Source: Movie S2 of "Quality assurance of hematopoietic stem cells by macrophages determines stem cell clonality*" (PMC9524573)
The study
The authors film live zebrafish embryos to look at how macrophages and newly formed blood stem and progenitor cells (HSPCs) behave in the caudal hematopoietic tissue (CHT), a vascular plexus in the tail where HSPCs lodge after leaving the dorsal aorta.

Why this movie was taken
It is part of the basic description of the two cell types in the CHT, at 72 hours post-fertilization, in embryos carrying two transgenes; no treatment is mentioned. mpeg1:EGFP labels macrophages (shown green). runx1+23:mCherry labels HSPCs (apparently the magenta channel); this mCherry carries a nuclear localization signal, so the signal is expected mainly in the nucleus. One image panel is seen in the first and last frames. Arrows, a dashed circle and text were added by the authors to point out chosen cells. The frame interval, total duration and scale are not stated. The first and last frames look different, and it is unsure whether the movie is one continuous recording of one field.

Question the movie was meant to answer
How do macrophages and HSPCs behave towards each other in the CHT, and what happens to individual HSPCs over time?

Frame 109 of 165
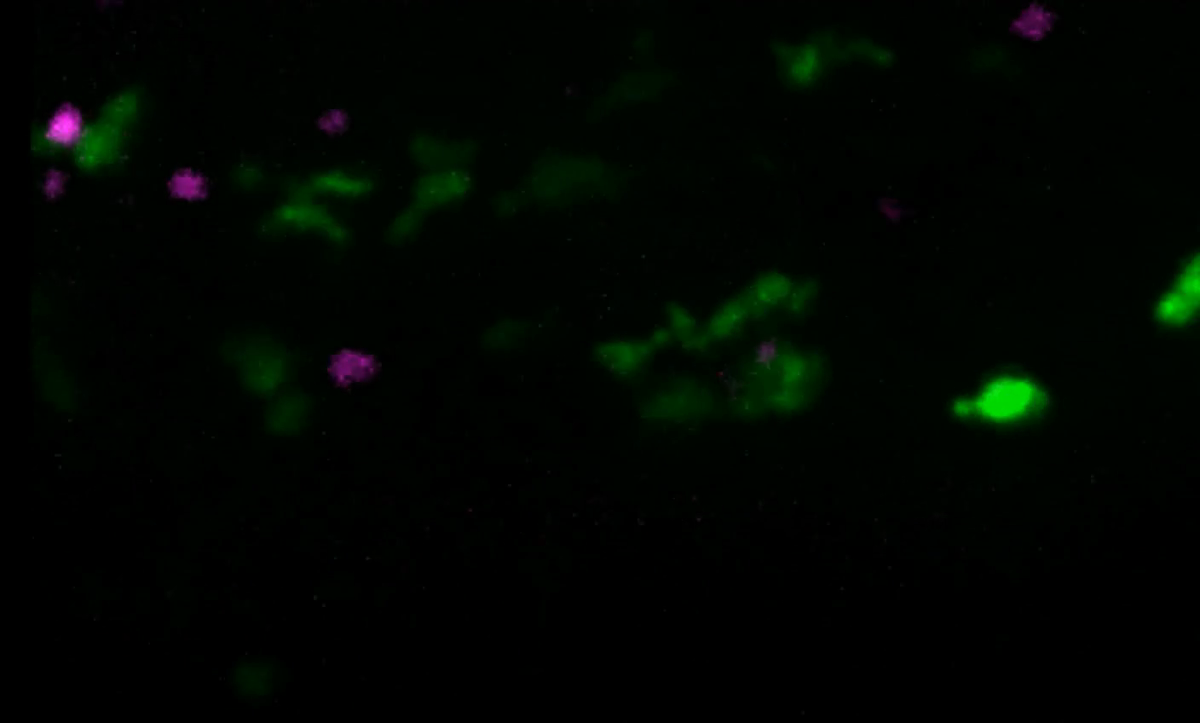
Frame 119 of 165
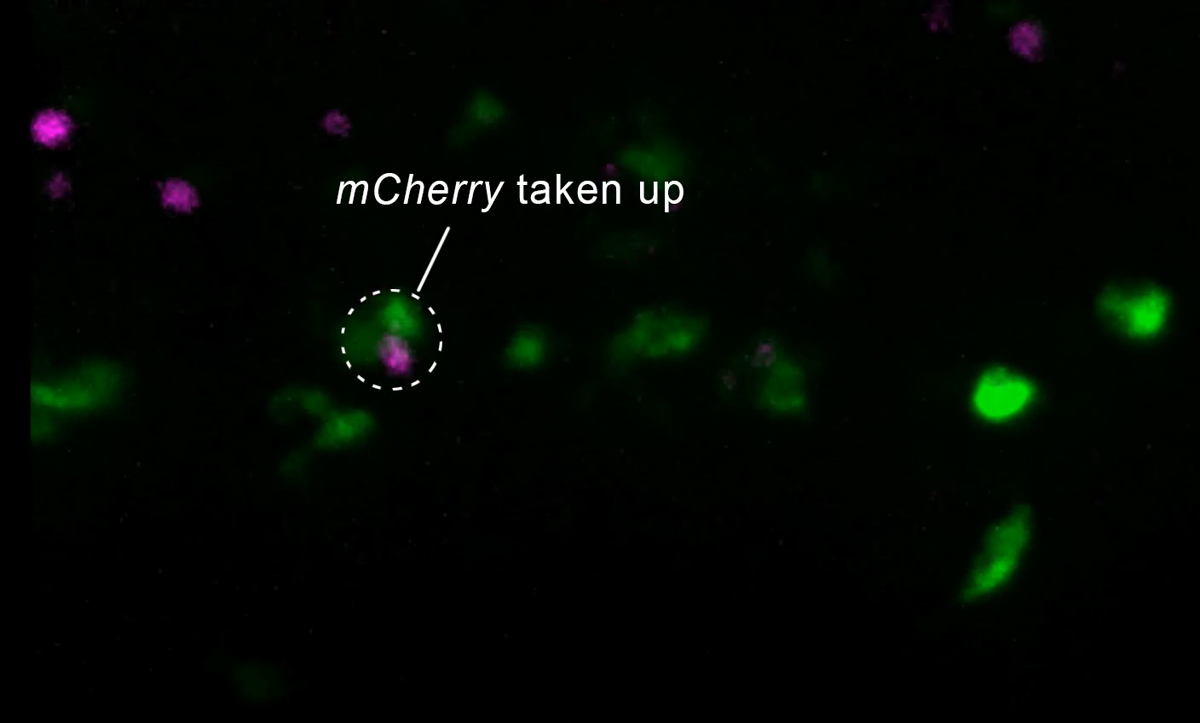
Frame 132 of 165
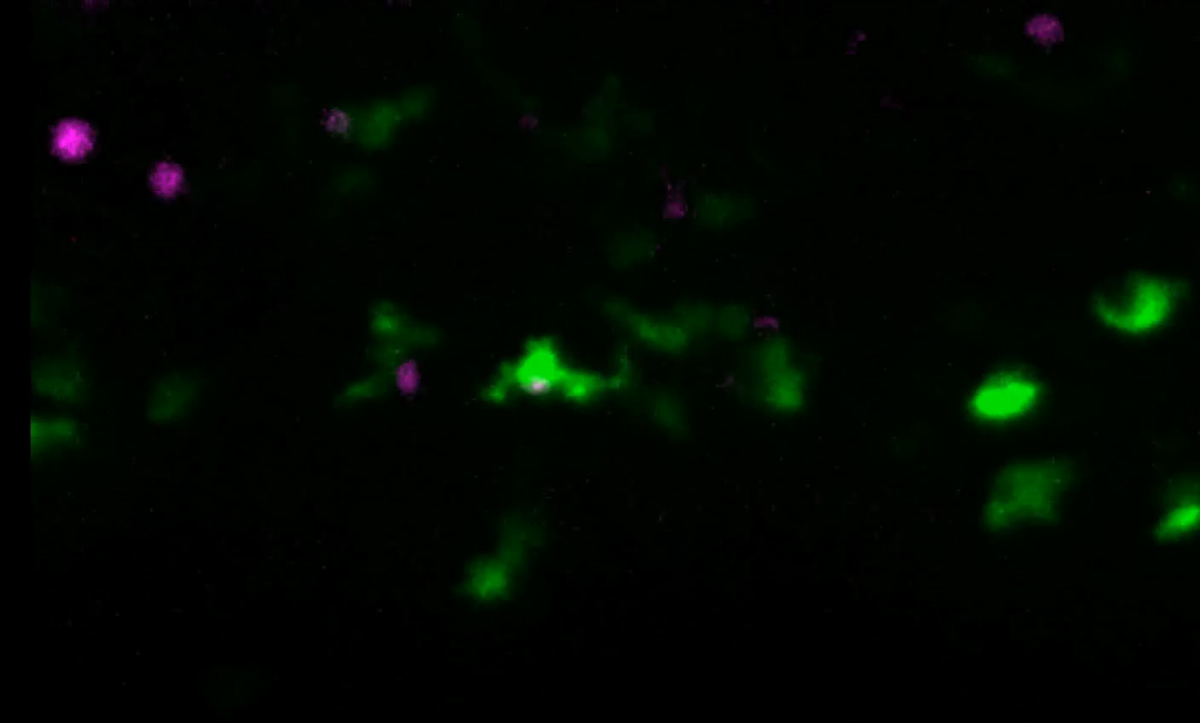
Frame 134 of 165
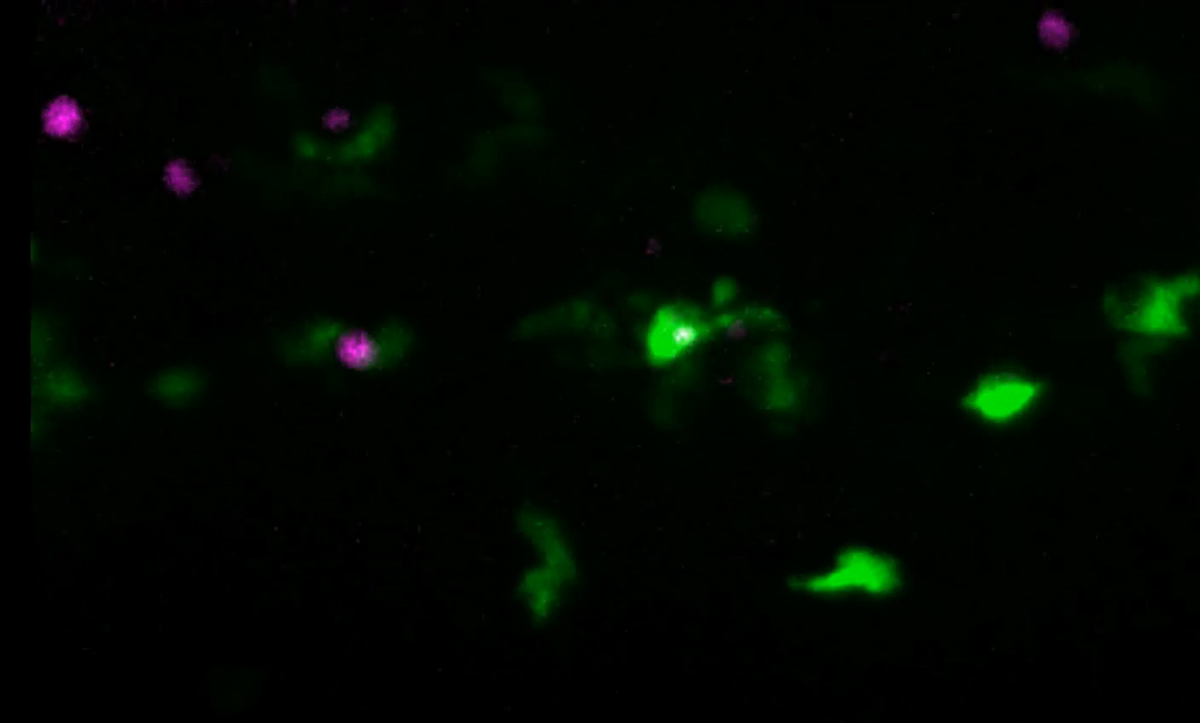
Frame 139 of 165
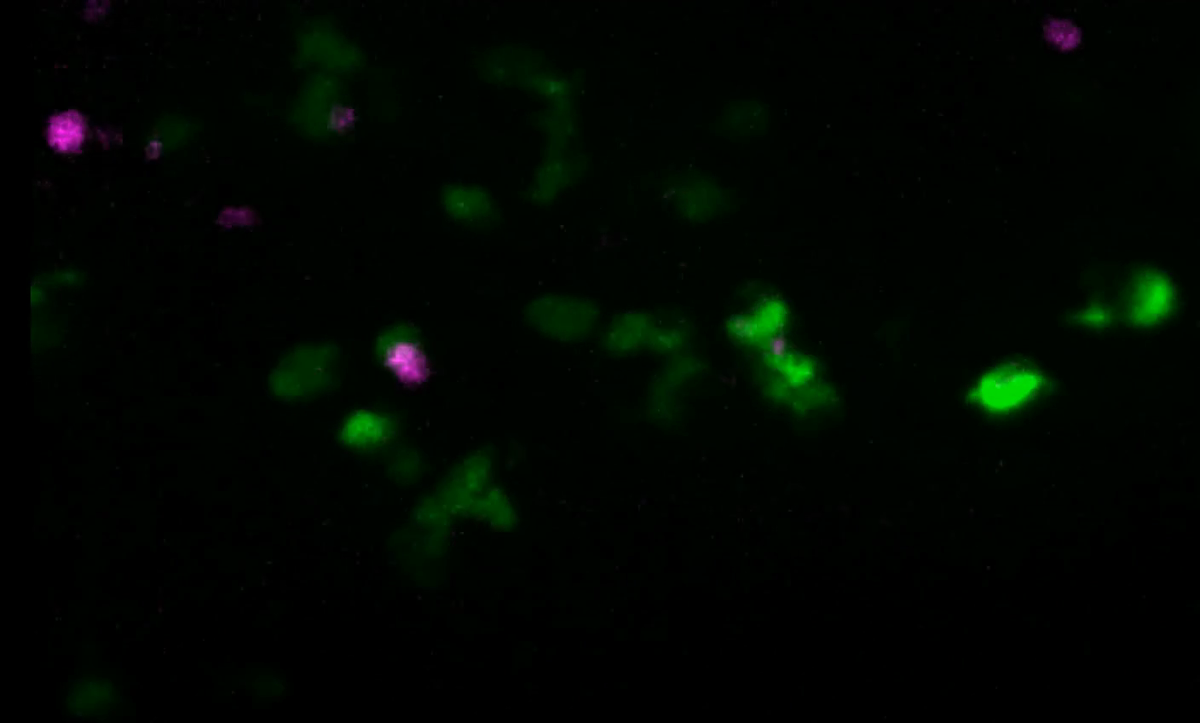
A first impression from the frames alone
A large meal parks the macrophage; a small bite does not. Seen: after its mCherry fades to background, the doomed cell's macrophage compacts into a bright oval and keeps nearly the same place and shape to the end. The bite-carrying macrophage stretches, crawls several cell lengths and contacts other cells. Inference: a whole-cell load may suspend patrol through membrane, cytoskeletal or metabolic cost, giving a refractory period that limits serial killing of HSPCs. The arrest begins around the time cargo signal is lost, not during carriage, when the cell was very mobile in form. It could instead be sick, dying, or held in a confined space.

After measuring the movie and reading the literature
One fed macrophage sits still; so do others
In one zebrafish movie, the single macrophage (1 of 1) that digested a whole blood stem cell drew into a tight oval and stayed put to the end, while the single one (1 of 1) followed with a small bite crawled away; because macrophages with no whole-cell meal seen also sit still, the movie cannot show that the meal caused the stop.

A macrophage that has swallowed a whole blood stem cell might be unable to hunt until it has dealt with the meal. The decisive tests (many eaters and nibblers, a death dye, a lysosome reporter, follow-up to recovery) cannot be run on these movies, and the one available control goes against a meal-specific stop.

What is seen is one cell of each kind. After removing held and replayed frames (126 distinct images of 165) and subtracting drift, the one eater moved 21.6 px per image at frames 64-75, 10.3 px at 76-100 and 4.9 px, the noise floor, from 103 to the end. Its cargo signal fell within about two images at 99-101 and it then formed a compact oval. My first comparison used unequal thresholds; matched ones give the same speeds, although at the highest threshold rounding was already partly under way while cargo was visible. So slowing precedes cargo loss. The oval still makes small protrusions, which argues against death. The one bite carrier covered about 460 px, eight cell diameters, in 15 images and was then lost.

Three macrophages with no whole-cell meal seen also sit still. A dim resident in S2 steps 5.3-7.1 px over frames 69-137; an early round S2 cell holds its place at frames 4-28, then shifts about 50 px and meets an HSPC; a compact round cell in S1 stays 46 frames. In S3 a macrophage with a dying body inside was in place beforehand and lengthened as the body dimmed. Earlier meals cannot be excluded, so these weaken the idea rather than refute it. Clean repeats: 0 of 2 movies.

All main and supplementary figures were viewed; none plots macrophage movement after a meal. Supp Fig 2 shows that HSPC-engaged macrophages are richer in lysosome and cholesterol dyes, consistent with a digestive load but silent on motility.

The general idea is published: normal zebrafish brain macrophages slow transiently after phagocytosis and recover (PMC4819607). Fly work disagrees: corpse load leaves motility unchanged in one study (PMC7612538), and excess apoptosis slows macrophages without needing engulfment in another (PMC7428013).

My best explanation is a transient digestive pause (about 45%), closely rivalled by meal-independent sessile behaviour (about 40%). Cause, mechanism and any limit on serial killing are untested. What remains new is only the contrast between whole meal and bite, in one cell each.

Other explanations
1. Sessile and motile states or confined niches, independent of meal (about 40%). For: 3 macrophages with no whole-cell meal seen sit still. S2 dim resident, frames 69-137, step 5.3-7.1 px depending on threshold, beside or holding tiny mCherry specks. S2 early round cell, within about 20 px at frames 4-28 with solidity 0.97, then shifts about 50 px upward by frame 31 and meets an HSPC, so a compact cell can move again. S1 round cell. Against: the eater had been vigorous in shape and changed around cargo loss; the dim resident is less compact (36-43% of images with solidity <0.9); meals before recording cannot be excluded.
2. Sick, dying or photodamaged eater (about 10%). For: rounding and brightness. Against: no blebbing, fragmentation or EGFP loss in 54 images; protrusions persist. No death dye in S2.
3. Identity swap or cargo hand-over at 101-103 (about 5%). For: abrupt cargo loss; another cell touching at 75 and 84-88. Against: position continuous to about 25 px; no cargo-bearing cell seen leaving. Movement out of the focal volume cannot be tested.
4. Frozen frames, drift or threshold choice: rejected.

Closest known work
Nearest: PMC4819607 (Berg 2016; passages opened). Wild-type zebrafish macrophages turn vacuolated after phagocytosis, slow transiently, then move again; reversion within 4 h; storage mutants stay immotile but extend pseudopods; bead-laden ones migrate poorly. Same: meal then pause, zebrafish. Differs: brain, vacuolated not compact, no bite comparison. Left as new: only the whole-meal against bite contrast in the HSPC niche, seen in one cell of each kind.
PMC7612538 (2022; passages opened): fly macrophages stay highly motile, corpse burden does not affect basal motility; calls arrest after ingestion debated. Opposite result, another animal.
PMC7428013 (2020; passages opened): excess apoptosis slows fly macrophages; engulfment not required.
PMC9674339 (passages opened): zebrafish microglia eat one neuron at a time, rate depends on digestion; bears on serial eating, not parking.
PMC7262594 (passages opened): fly macrophages are sometimes stationary under spatial constraint.
PMC12716991 (not opened, abstract opening): what sets trogocytosis versus phagocytosis.

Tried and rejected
Holds and replays as cause of stillness: rejected. Late motion as resumed patrol: rejected, field drift. Unequal thresholds in my first comparison: found and rerun matched; speed result stands, the rounding contrast is weaker at threshold 90. Hidden cargo: a faint rim at 115-138 is near compression noise. Automated linking of all green cells gave short or merged tracks; used only to find sessile cells, so no population rate of parking. S1 lower-left track unreliable, not used; S3 colour-separated track judged only by eye. The earlier statement that the round S2 cell holds to about frame 35 was too long: it holds to 28. Search for sessile CHT macrophage subsets gave no direct match.

